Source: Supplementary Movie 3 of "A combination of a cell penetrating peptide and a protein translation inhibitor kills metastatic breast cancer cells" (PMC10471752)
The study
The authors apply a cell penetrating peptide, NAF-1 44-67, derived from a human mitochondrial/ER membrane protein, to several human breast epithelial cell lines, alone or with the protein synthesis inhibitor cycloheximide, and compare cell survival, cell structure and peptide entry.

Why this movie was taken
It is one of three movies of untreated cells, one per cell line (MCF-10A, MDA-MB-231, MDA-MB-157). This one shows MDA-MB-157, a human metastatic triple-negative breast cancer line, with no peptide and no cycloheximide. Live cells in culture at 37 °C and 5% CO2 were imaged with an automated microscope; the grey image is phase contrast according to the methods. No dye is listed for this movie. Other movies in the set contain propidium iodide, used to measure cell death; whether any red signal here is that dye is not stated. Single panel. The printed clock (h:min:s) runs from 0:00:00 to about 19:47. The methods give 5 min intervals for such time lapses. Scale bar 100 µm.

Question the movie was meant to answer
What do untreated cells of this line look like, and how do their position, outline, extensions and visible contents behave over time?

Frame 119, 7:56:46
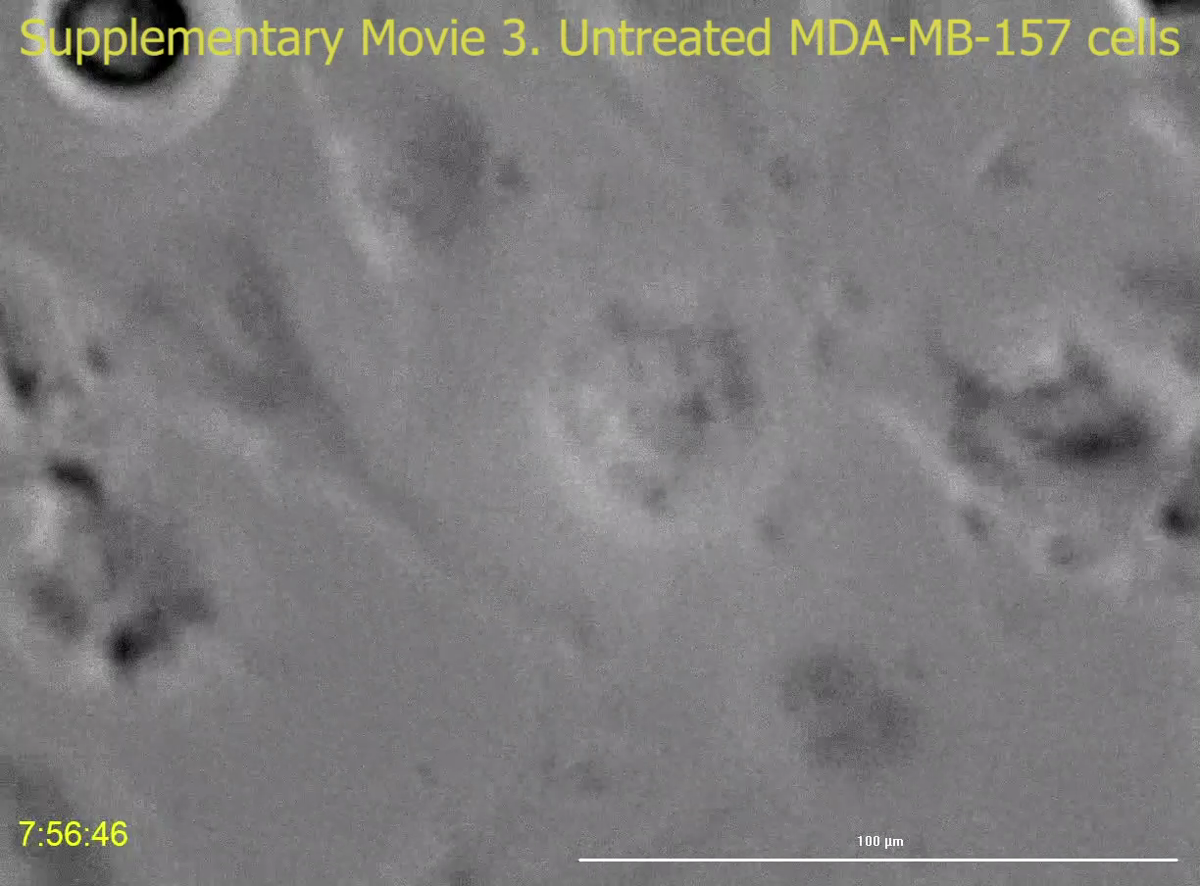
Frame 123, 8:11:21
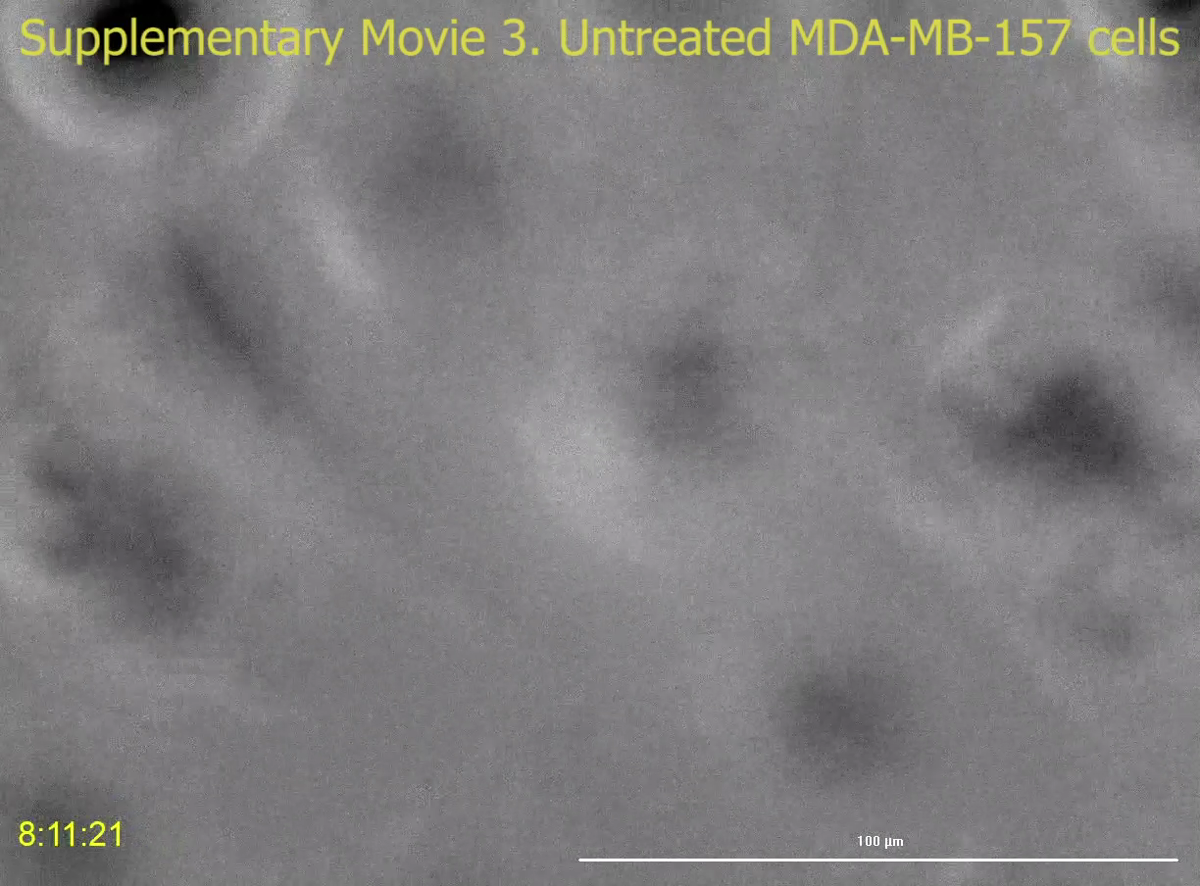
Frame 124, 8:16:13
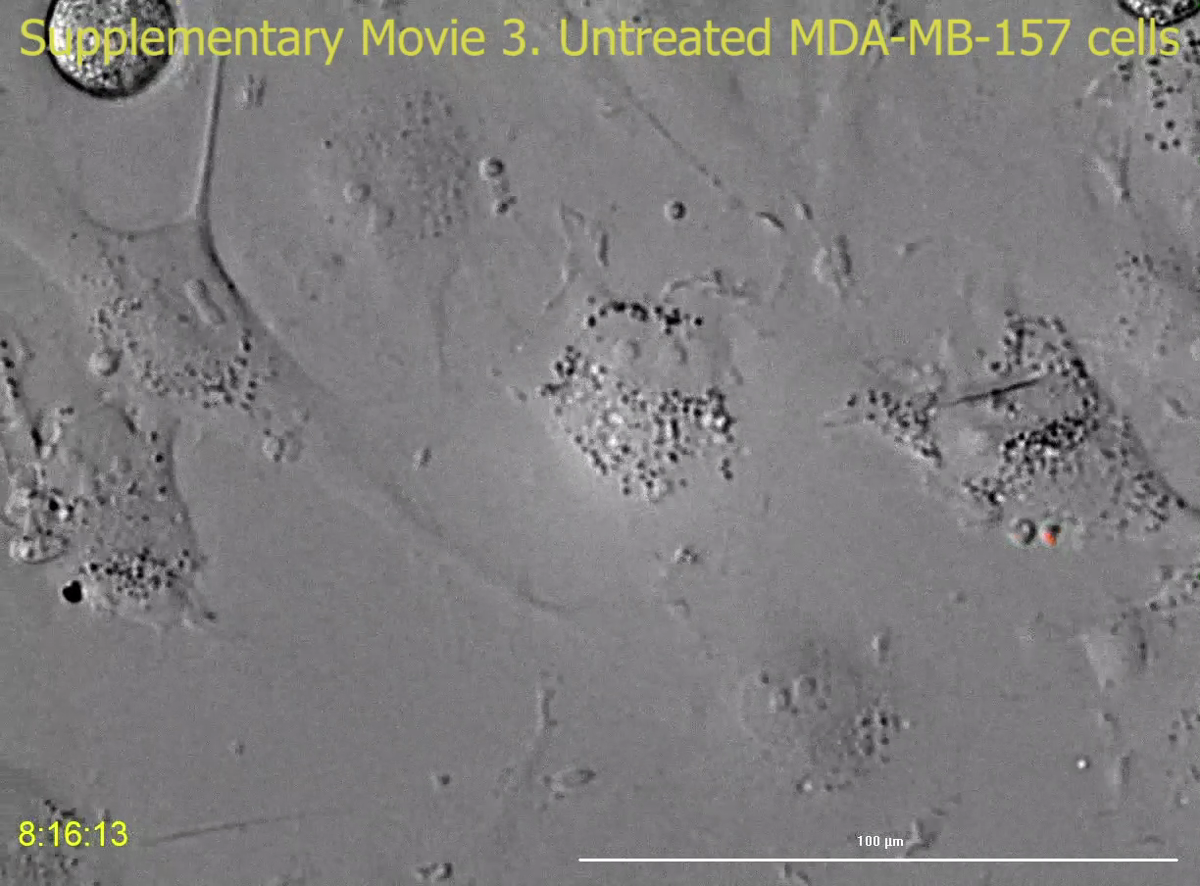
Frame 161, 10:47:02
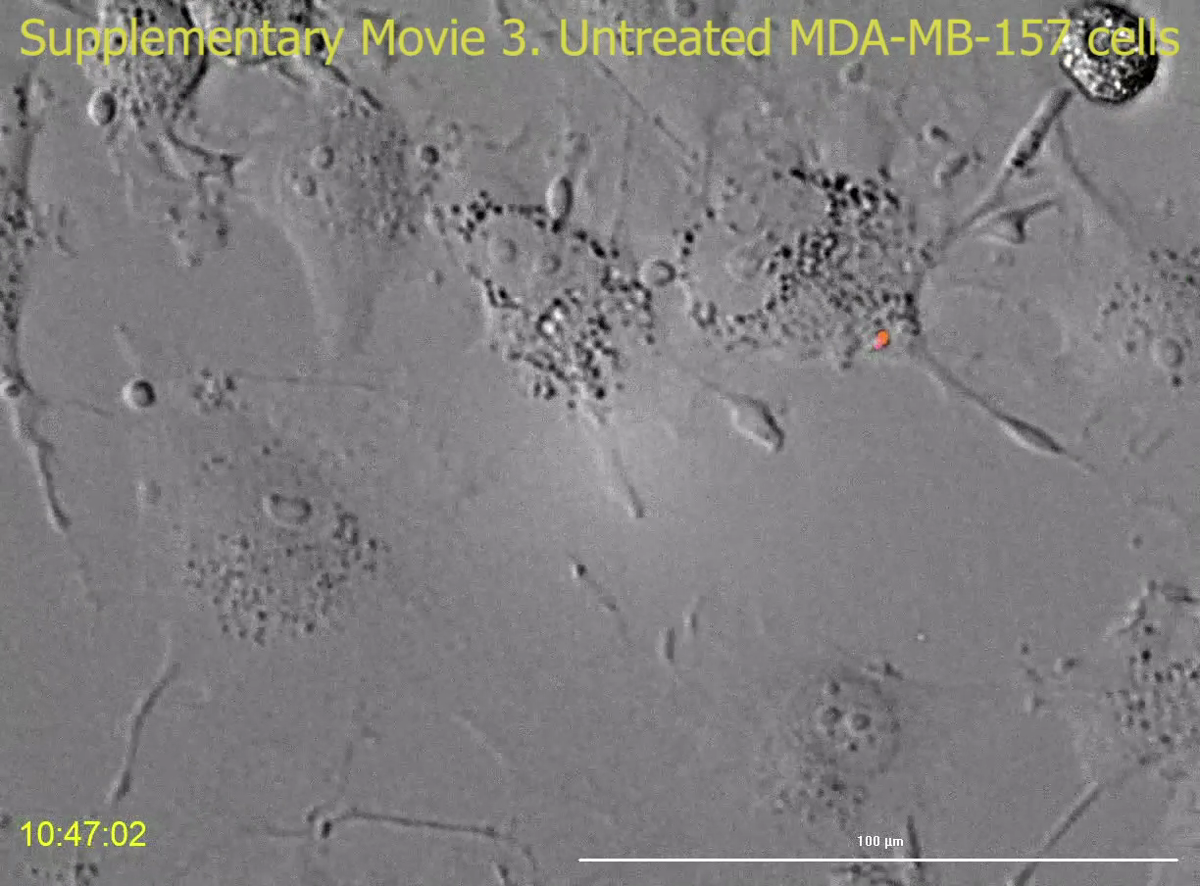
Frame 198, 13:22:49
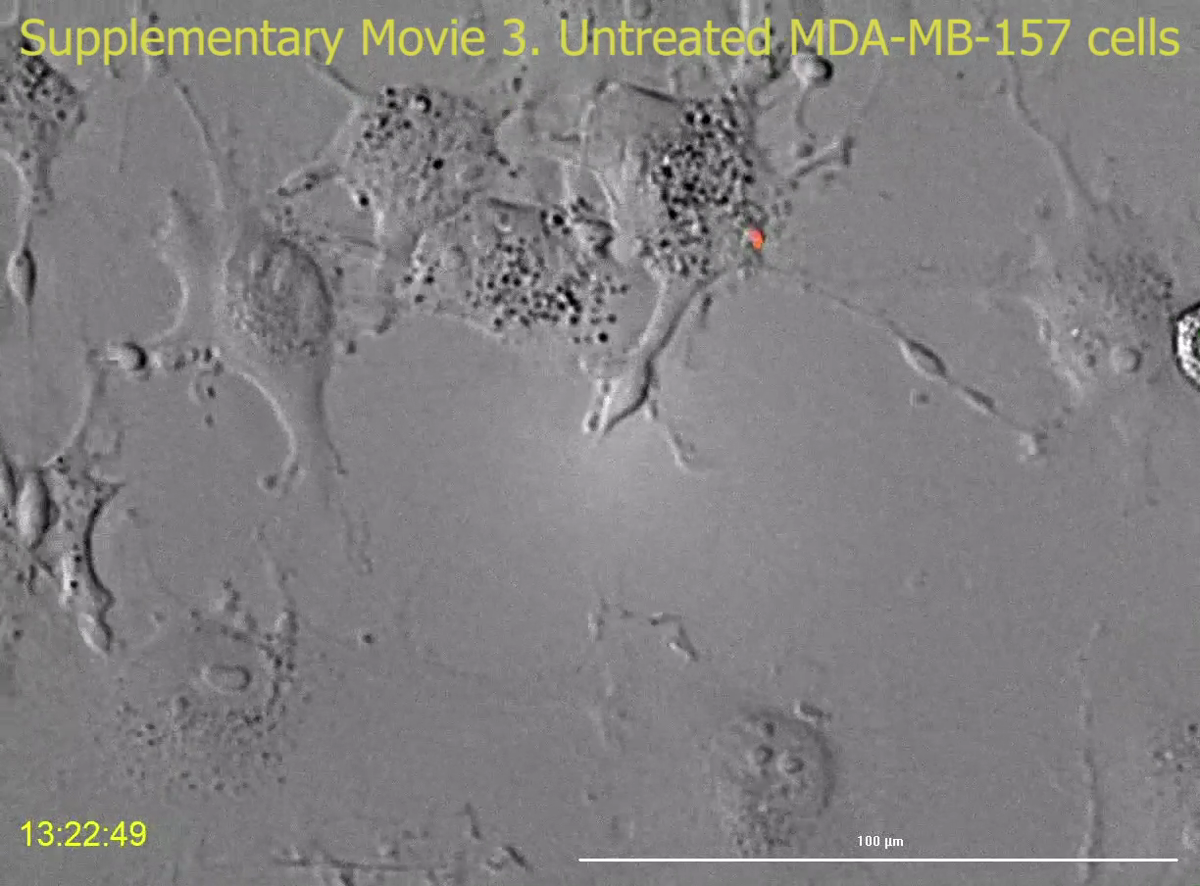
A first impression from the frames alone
A probably anucleate fragment persists for hours and changes between round and lemon-shaped. Seen: a body about 5 µm wide stays near one spot from about 8:26 to 12:20. It is round at 8:26 and 10:08–10:47, then lemon-shaped with a short tail at 11:11–12:20. A round body is near that place again at 13:22–13:33. Similar bodies nearby are spindle-shaped, square or round during the first hours. Inference: inert debris would not be expected to change shape repeatedly, so it may be a sealed cytoplast or a migrasome-like remnant that keeps adhesion and cortical tension. The notes call such bodies fragments or shed tails and do not follow their behaviour. Caveats: focus and passive pulling by strands or passing cells could alter the outline, and identity is less certain across long gaps.

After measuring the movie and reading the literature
A small shed cell piece changes shape
In one movie of untreated breast cancer cells, one 5–9 µm piece of apparent cell material lasts for hours among moving cells and changes from round to lemon-shaped, but pulling by strands or neighbouring cells could explain the change and the later return to round is seen only by eye.

The tests that could prove the reader's interpretation cannot be run here: there is no membrane, actin or DNA label, no myosin inhibitor, and no cut strand. One test that could be run came out against the claim: the return to a round shape is not confirmed by measurement at any of 8 segmentation settings.

What is seen is one body in one movie. It is smooth, about 5–6 µm wide and 6–9 µm long, among wandering untreated MDA-MB-157 cells. It can be followed by eye in frames 126–214. What looks like the same body runs back to frame 1 as a spindle with a tail, which would make its life about 14 h; a defocused gap and a jump at 155–159 leave identity open.

Its clearest change lies between frames 162 and 163, about 5 min apart. At the main setting aspect ratio rises from 1.06±0.04 (n=4 frames) to 1.44±0.15 (n=24), with equal image sharpness. The rise appears at 6 of 8 settings and vanishes at the strictest threshold. An inert dark particle varied from 1.12 to 1.54, so the number alone is not decisive; the abrupt, sustained change to a pointed outline is what persuades. Later it looks round again, by eye only.

The likeliest identity is a shed piece of cytoplasm or a swollen strand remnant (inference). No nucleus is visible, but that does not prove it is absent. The likeliest cause of the change is mechanical: a fibre holds one pole before and after the step, the body had moved about 11.6 µm relative to the neighbouring nucleus shortly before, and a cell process touches it before it rounds. Contraction of its own is possible, because no cell body touches it at the step and the surroundings are quiet, but it is untested.

No repeat was seen in 4 of 4 other movies opened, all only sampled. In this movie, 1 of about 3 small bodies looked at changed in this way.

In the passages and Figures 3, 5 and 7 viewed, the source paper does not describe such fragments. The nearest known case is the blebbisome, a piece without a definable nucleus left attached after retraction, which blebs continuously; MDA-MB-231 cells also leave membrane fragments in their wake. What remains new is one unlabelled, non-blebbing example in another line. It is a modest new case of a known kind, and a lead for labelled, faster imaging.

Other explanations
1. Autonomous contraction and adhesion of a living cytoplast (about 20%). For: no cell body touches it at 162–163 and the surroundings are quiet. Against: the strand at its pole, the earlier jump, and contact before rounding.
2. Swelling on a strand still continuous with a cell (about 25%, overlaps with the best explanation). For: another bead slides along a strand. Against: only a short tail is visible at 163–185.
3. Migrasome (about 5–10%). Against: 0.5–3 µm in print, here 5–9 µm.
4. Blebbisome (about 10%). For: size and left-behind origin. Against: continuous blebbing in print, none seen here at 5 min intervals.
5. Inert debris or apoptotic body (about 10–15%). Against: spindle, triangular, lemon and round forms by eye. For: the dark particle's AR also fluctuates.
6. Different objects joined in the 14 h record (about 15–20%); for 159–205 under 5%.
7. Focus or contour artefact as the whole cause of the 162–163 step (about 5–10%): sharpness is unchanged and the outline visibly changes, but the step vanishes at the strictest threshold.

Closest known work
Nearest: PMC11906356 (opened by keyword), blebbisomes: large vesicles without a definable nucleus, left attached in one retraction event; 5–20 µm, mean 10.9 µm in MDA-MB-231. Same: size range, left-behind attached piece, breast cancer cells. Different: they bleb continuously; here no blebs, and a round/lemon change in another line, without labels.
PMC7733495 (opened by keyword): MDA-MB-231 cells leave membrane-bound fragments in their wake on collagen I. Same: shed fragments. Different: hours-long shape behaviour is not in the passages read.
PMC12905855 (opened by keyword), review: migrasomes 0.5–3 µm.
PMC4552846 (not opened, abstract): cut anucleate fragments of Dictyostelium and leukocytes bleb.
PMC12376581 (not opened, abstract): nuclei-free fragments shed under shear.
What is left as new: one unlabelled example of a lasting, non-blebbing body that changes outline in MDA-MB-157.

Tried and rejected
The backward template track lost the body and was replaced by hand anchors. The first segmentation merged neighbouring granules; the second clipped the lemon frames; the third was used and then varied over 8 settings: the step held in 6 of 8, the return to round in none. The black particle was first segmented wrongly, then measured to frame 68, with AR scatter 1.12–1.54. Stage-corrected positions were dropped for a false jump at frame 171 and replaced by tracking the neighbour's nucleus. AR against local clutter found nothing (rho -0.14, p=0.28); it had no positive control. My earlier reading of the late frames as a measured return to round is withdrawn.

